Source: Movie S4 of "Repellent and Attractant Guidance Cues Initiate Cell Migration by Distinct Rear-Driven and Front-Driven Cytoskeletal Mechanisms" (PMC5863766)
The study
The authors film live Dictyostelium discoideum amoebae in steep gradients of an attractant (cAMP) or a repellent (8CPT, a cAMP analog) released from a micropipette. They follow the cell margin, actin filaments and myosin II as non-polarized cells become polarized and begin to migrate.

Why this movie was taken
It is the actin recording for the repellent. A wild-type (AX2) cell, made aggregation-competent by starvation and cAMP pulses, was cooled on ice to remove its polarity, then rewarmed and exposed to 8CPT. The 8CPT source is off screen to the left. Left panel: DIC image of the cell. Right panel: fluorescence of the same cell, in grey, from GFP fused to the F-actin-binding domain of ABP-120 (brighter means more actin filaments). Black lines drawn on the DIC panel are fixed reference marks for margin position; they are not cell structures, and marks are added during the movie. Confocal microscope, 63x objective, 1 frame per second, 45 s in total. Contrast is the same in all frames. No scale bar is given for the movie.

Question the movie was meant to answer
When and where do the cell margin and the actin filament distribution change as the cell responds to 8CPT, and how are the two related in time?

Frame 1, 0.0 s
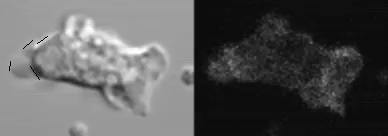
This is a Dictyostelium amoeba, starved and pulsed so that it expresses the cAMP receptors and signalling machinery for chemotaxis. Such cells normally move by polymerizing branched actin under the membrane to push out pseudopods, while myosin II, not imaged here, contracts the rear and sides. Surface receptors bias where each happens. In earlier work, 8CPT acted through these receptors but reversed the direction of polarity, sending cells away from the source. The GFP-tagged ABP-120 domain binds filaments, so its signal reports local F-actin on top of a diffuse cytosolic background. The test is whether, on the side facing the repellent, the margin stops or withdraws before, with or after F-actin loss, and when the opposite side starts to extend.

At present the cell has no single front. Lobes project toward the source, away from it and to the flanks, while vesicles and granules fill the middle. F-actin is patchy and modestly enriched in the source-facing lobe and the lobes at the opposite end, and lower in the granular body. The source-facing lobe seems to include a thin, organelle-free sheet, since reporter extends past its thick DIC edge almost to the outermost mark. A still frame cannot show whether any lobe is growing, or whether the repellent has already been sensed.

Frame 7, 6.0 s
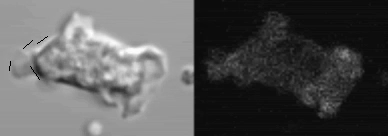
The cell is losing actin filaments and drawing in its margin at nearly the same time on the side facing the repellent. ABP-120 reporter signal in the source-facing lobe fades unevenly: the thin sheet loses about a fifth of it in the first 1-3 s, while the lobe's base is still rich in F-actin at 3 s and less than a fifth dimmer at 6 s. Signal stays strong or rises in patches in the lobes at the opposite end, so bleaching alone cannot explain the loss. Granules now occupy more of the formerly clear base of the source-facing lobe, as expected if the dense actin meshwork that excludes organelles is loosening there.

The upper shoulder, where the sheet joins the body, already peels away from its marks from about 1-3 s and has drawn in by roughly 4% of the cell's length at 6 s, so the lobe narrows behind the sheet. The sheet's tip still sits near the outermost mark and the thick edge has barely moved. Because the shoulder starts moving while much of the F-actin behind it remains, filament loss does not clearly come first. Probably 8CPT signalling suppresses new branched-actin assembly here while cortical tension is already pulling the margin in.

The far end is not yet a working front: its F-actin has increased locally without net outward advance, and its lower lobe has changed shape. The flank lobe still protrudes slightly, so polarity remains unresolved.

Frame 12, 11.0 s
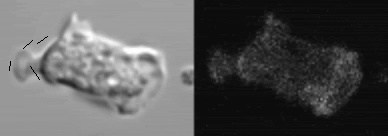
The withdrawal that began at the upper shoulder now takes in the whole source-facing body, while the base of its lobe loses most of its F-actin enrichment. ABP-120 signal at that base falls by 9 s from about one and a half times the level of the granular body to nearly the same level, so filament loss and retraction proceed together. The thick, granule-filled body pulls steadily away from the repellent and rounds up. The thin sheet's tip retreats much less, so the sheet becomes a small rounded lobe joined to the body by a narrowing neck. By 11 s the reporter is almost interrupted at that neck, though a faint connection remains. The sheet itself dims no further, so actin loss there is incomplete; it is probably held back by adhesion while cortical tension, perhaps with myosin II, draws in the body.

At the opposite end, F-actin remains enriched and now forms a more continuous band linking the two lobes as the notch between lower projections fills in. This end is reorganizing without net outward advance of its furthest point. The flank lobe has narrowed to a point, suggesting that it too is losing protrusive activity.

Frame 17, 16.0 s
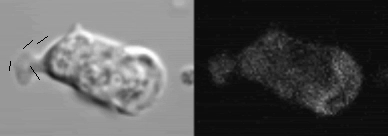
The cell is resolving its competing lobes into a single candidate front facing away from the repellent. The flank lobe, already narrowed to a point, now collapses most of the way into the body, and its ABP-120 signal flattens into the diffuse level around it. The source-facing part of the thick body keeps withdrawing, chiefly along its lower side, which draws in nearly twice as fast as in the previous 5 s, so the body tapers toward the neck. The thin sheet hardly moves and remains dim, still consistent with adhesion holding it.

At the opposite end, the remaining corners and notches smooth into one broad, rounded lobe. F-actin there spreads from two patches into a crescent behind a largely organelle-free rim, as expected for a dendritic meshwork excluding granules. Its margin fills out, mainly at the lower corner, but its furthest point advances barely at all. F-actin is therefore consolidating at the future front ahead of clear extension, while withdrawal is under way on the other side. Volume pushed over from the shrinking side could also contribute to the rounding.

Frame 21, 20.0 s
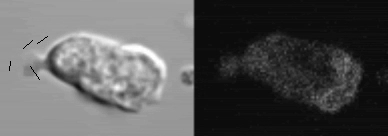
The cell is now withdrawing the thin sheet that lagged behind, so the side facing the repellent is retracting as a whole. The sheet's tip creeps inward at first, then pulls back faster from about 18 s as the sheet shrinks toward the neck. Its dim ABP-120 signal comes nearer the body, and the gap in reporter at the neck closes. This weakens any idea that the sheet had been severed, and fits its adhesions yielding to cortical tension, perhaps helped by myosin II. The sheet's own retraction lags its F-actin drop by more than ten seconds, although the shoulder behind it had been moving from the start.

The thick body edge next to the neck moves back only slightly while its lower side keeps drawing in, so it becomes blunt and rounded. The flank point is absorbed completely, as expected of a contractile rear without protrusions.

At the opposite end, the F-actin crescent persists and its patches even out, yet the furthest margin does not advance and a small notch reopens at its lower corner. Filament enrichment alone has therefore not yet produced sustained extension, and retraction is leading.

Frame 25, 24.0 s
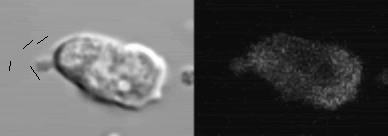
The cell keeps hauling in its repellent-facing side, and the body and thin sheet now withdraw together. Over these 4 s the sheet's tip moves in about one and a half times as far as the thick body edge, so the sheet is catching up and shortens to a small stub, still weakly labelled and still attached. The earlier situation of a retreating body and an anchored sheet has thus reversed, which suggests that adhesion no longer holds the sheet firmly. The body edge stays smooth and rounded, as expected under cortical tension, although myosin II cannot be judged here.

The opposite end keeps its crescent of F-actin without overall enrichment, but the balance shifts toward its lower half as the upper half dims. Its furthest margin still barely moves. The cell is therefore shortening from the rear rather than translocating; displaced cytoplasm has probably thickened the body.

A round, clear vacuole becomes distinct near the lower part of the future front by 22 s. It could be a filling contractile vacuole, or simply one moving into focus.

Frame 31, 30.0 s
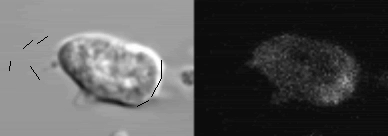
The cell has almost finished retracting its repellent-facing side and is concentrating F-actin at the opposite end, but has not begun to translocate. The thin sheet shrinks to a tiny remnant, with the ABP-120 signal tapering to a point beside it, while the thick edge behind it draws in only slightly.

At the far end, the reporter stays crescent-shaped until about 27 s, then intensifies in its lower half and is brightest at 30 s. With bleaching unable to raise signal, this probably reflects local filament assembly or accumulation. The margin there does not advance; its sharp lower corner instead rounds off. The marks added along it at 30 s give a baseline for any later extension.

The lower flank pushes out a small, thin, organelle-free lobe from about 26-27 s. Its reporter is dim, so it could be a weak pseudopod or a bleb driven by cortical tension. Protrusion is therefore not yet confined to the future front.

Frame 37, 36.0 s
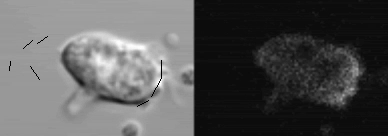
The cell now begins to extend away from the repellent, about 30 s after withdrawal began on the other side. The upper corner of the far end swells first, from about 32-33 s, as a clear, organelle-free lobe beyond the marks. A small point appears at the middle at 33-34 s, and by 36 s the lower corner bulges too. The thick granular body does not advance with them, so this is early protrusion, not yet translocation.

ABP-120 signal, concentrated in the lower half at first, spreads upward and sharpens into a band along the middle and lower margin. There, enrichment preceded extension by several seconds; probably the filaments became organized close enough to the membrane for branched polymerization to push it. The upper lobe is different: it starts where the reporter was weaker, and its signal recovers only modestly as it extends. Strong prior enrichment is therefore not required, and pressure from rear contraction could help there.

The clear vacuole fades out by about 33 s, as expected if it were a contractile vacuole discharging, though it may have left focus.

The repellent-facing remnant is nearly gone, and the body edge there creeps inward with weak reporter signal. The flank lobe, however, lengthens over several seconds into a blunt, dimly labelled finger. Such slow growth favours a weak pseudopod over a typical rapid bleb, and shows that protrusion is still not confined to one front.

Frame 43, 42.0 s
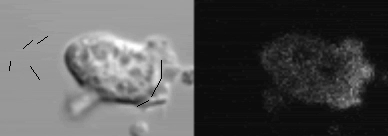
The cell now has a working front: the side away from the repellent extends throughout these 6 s while the repellent-facing body edge, weakly labelled, creeps in the same direction. With both ends moving away from 8CPT, net translocation is probably beginning, although most of the granular body still stays behind the marks.

The front advances as a thin, largely organelle-free sheet at three sites by broadly similar amounts: the upper lobe, the middle and the lower corner. The stretches between them lag, so its outline becomes scalloped. ABP-120 signal moves outward with it. The narrow band breaks into patches by 37-38 s, then broadens into a zone filling the new sheet. The lower part dims for a few seconds and partly recovers, while the middle stays bright. This fits continued branched assembly near the membrane, with filaments spread over more area; average cell brightness holds steady, so bleaching adds little. A narrow, bright band thus need not persist during extension.

The flank finger stops lengthening appreciably and remains dim, so growth is now mainly at the front, but this competing protrusion has not been withdrawn.

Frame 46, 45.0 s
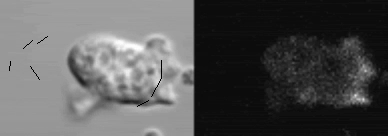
The new front keeps advancing unevenly, with its lower corner now the most active part. That corner pushes out steadily into a pointed projection, and ABP-120 signal gathers there until it is the brightest site in the cell at 45 s. The middle lobe stays enriched but gains little ground, while the upper lobe rounds up with weaker signal. Actin assembly probably shifts between competing sites along one front, here coinciding with local extension.

The repellent-facing edge creeps the same way without F-actin enrichment, so both ends are shifting away from 8CPT. The dim flank finger neither grows nor clearly retracts. A faint F-actin patch near the lower side of the body at 44-45 s has no visible protrusion.

Overall, withdrawal and F-actin loss on the repellent-facing side came first and nearly together. Extension opposite began about 30 s later, following F-actin enrichment at the middle and lower front but not clearly at the upper lobe. Myosin II's contribution remains untested here.

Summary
In this starved Dictyostelium cell, local actin assembly appears to support protrusion, while cortical tension, probably involving myosin II, draws in regions that lose support. Receptor signalling presumably links 8CPT to both, but this movie images only the margin and F-actin.

At 0 s the cell has competing lobes and patchy F-actin. On the repellent-facing side the upper shoulder starts to draw in at 1-3 s, as ABP-120 reporter falls in the thin sheet; the lobe's base loses most of its enrichment by 9 s. The thick body there clearly withdraws by 11 s, while the thin sheet lags, probably held by adhesion; it retracts mainly from 18 s and is nearly gone by 30-36 s. The upper flank lobe collapses by about 16-20 s.

F-actin at the opposite end merges into a crescent by 16 s, shifts toward its lower half and intensifies there from 28-30 s to about 33 s. Extension begins at about 32-34 s, first at the upper corner, then at the middle and lower corner, and continues to 45 s as uneven, F-actin-containing lobes. The repellent-facing edge creeps the same way, so translocation is just beginning, with a flank finger still present.

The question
The movie answers this partly: in this one cell the order between the two ends is clear, the cause is not. On the repellent-facing side, margin withdrawal (shoulder from 1-3 s, thick body clearly by 11 s) and F-actin loss (sheet at 1-3 s, lobe base mostly by 9 s) overlap, and neither clearly leads; the thin sheet follows (18-30 s). On the opposite side, F-actin is enriched from early on, becomes a crescent by 16 s and is strongest low on the front at about 33 s. There enrichment precedes extension by several seconds, but the upper lobe, the first to extend, has no such strong prior rise. Retraction leads extension by about 30 s. The time of 8CPT arrival is not shown, so absolute response delays are unknown, and early thinning could contribute to signal loss.

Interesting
1. The future front holds F-actin for over 15 s without advancing, and extension then starts at its upper corner, not at the brightest site. Enrichment may be neither sufficient nor strictly needed; filament organization at the membrane or falling tension and rear pressure may matter more. The timing is fairly certain, the mechanism speculative. Test with Arp2/3-complex and membrane-tension reporters, and by blocking retraction.

2. A dim finger grows from the lower flank from 26-27 s, lengthens over several seconds and persists to 45 s. It could be a weak pseudopod or a slow, pressure-driven protrusion escaping suppression. The finger is certain, its mechanism is not, and low signal may reflect thinness. Test with a cytosolic volume marker, Arp2/3 inhibition and myosin II-null cells.

3. The source-facing sheet stays behind as the body withdraws, joined by a neck (11-16 s). Adhesion probably outlasts local actin loss; I am moderately confident. Test by imaging contact area with interference reflection or TIRF, and with talin A-null cells.

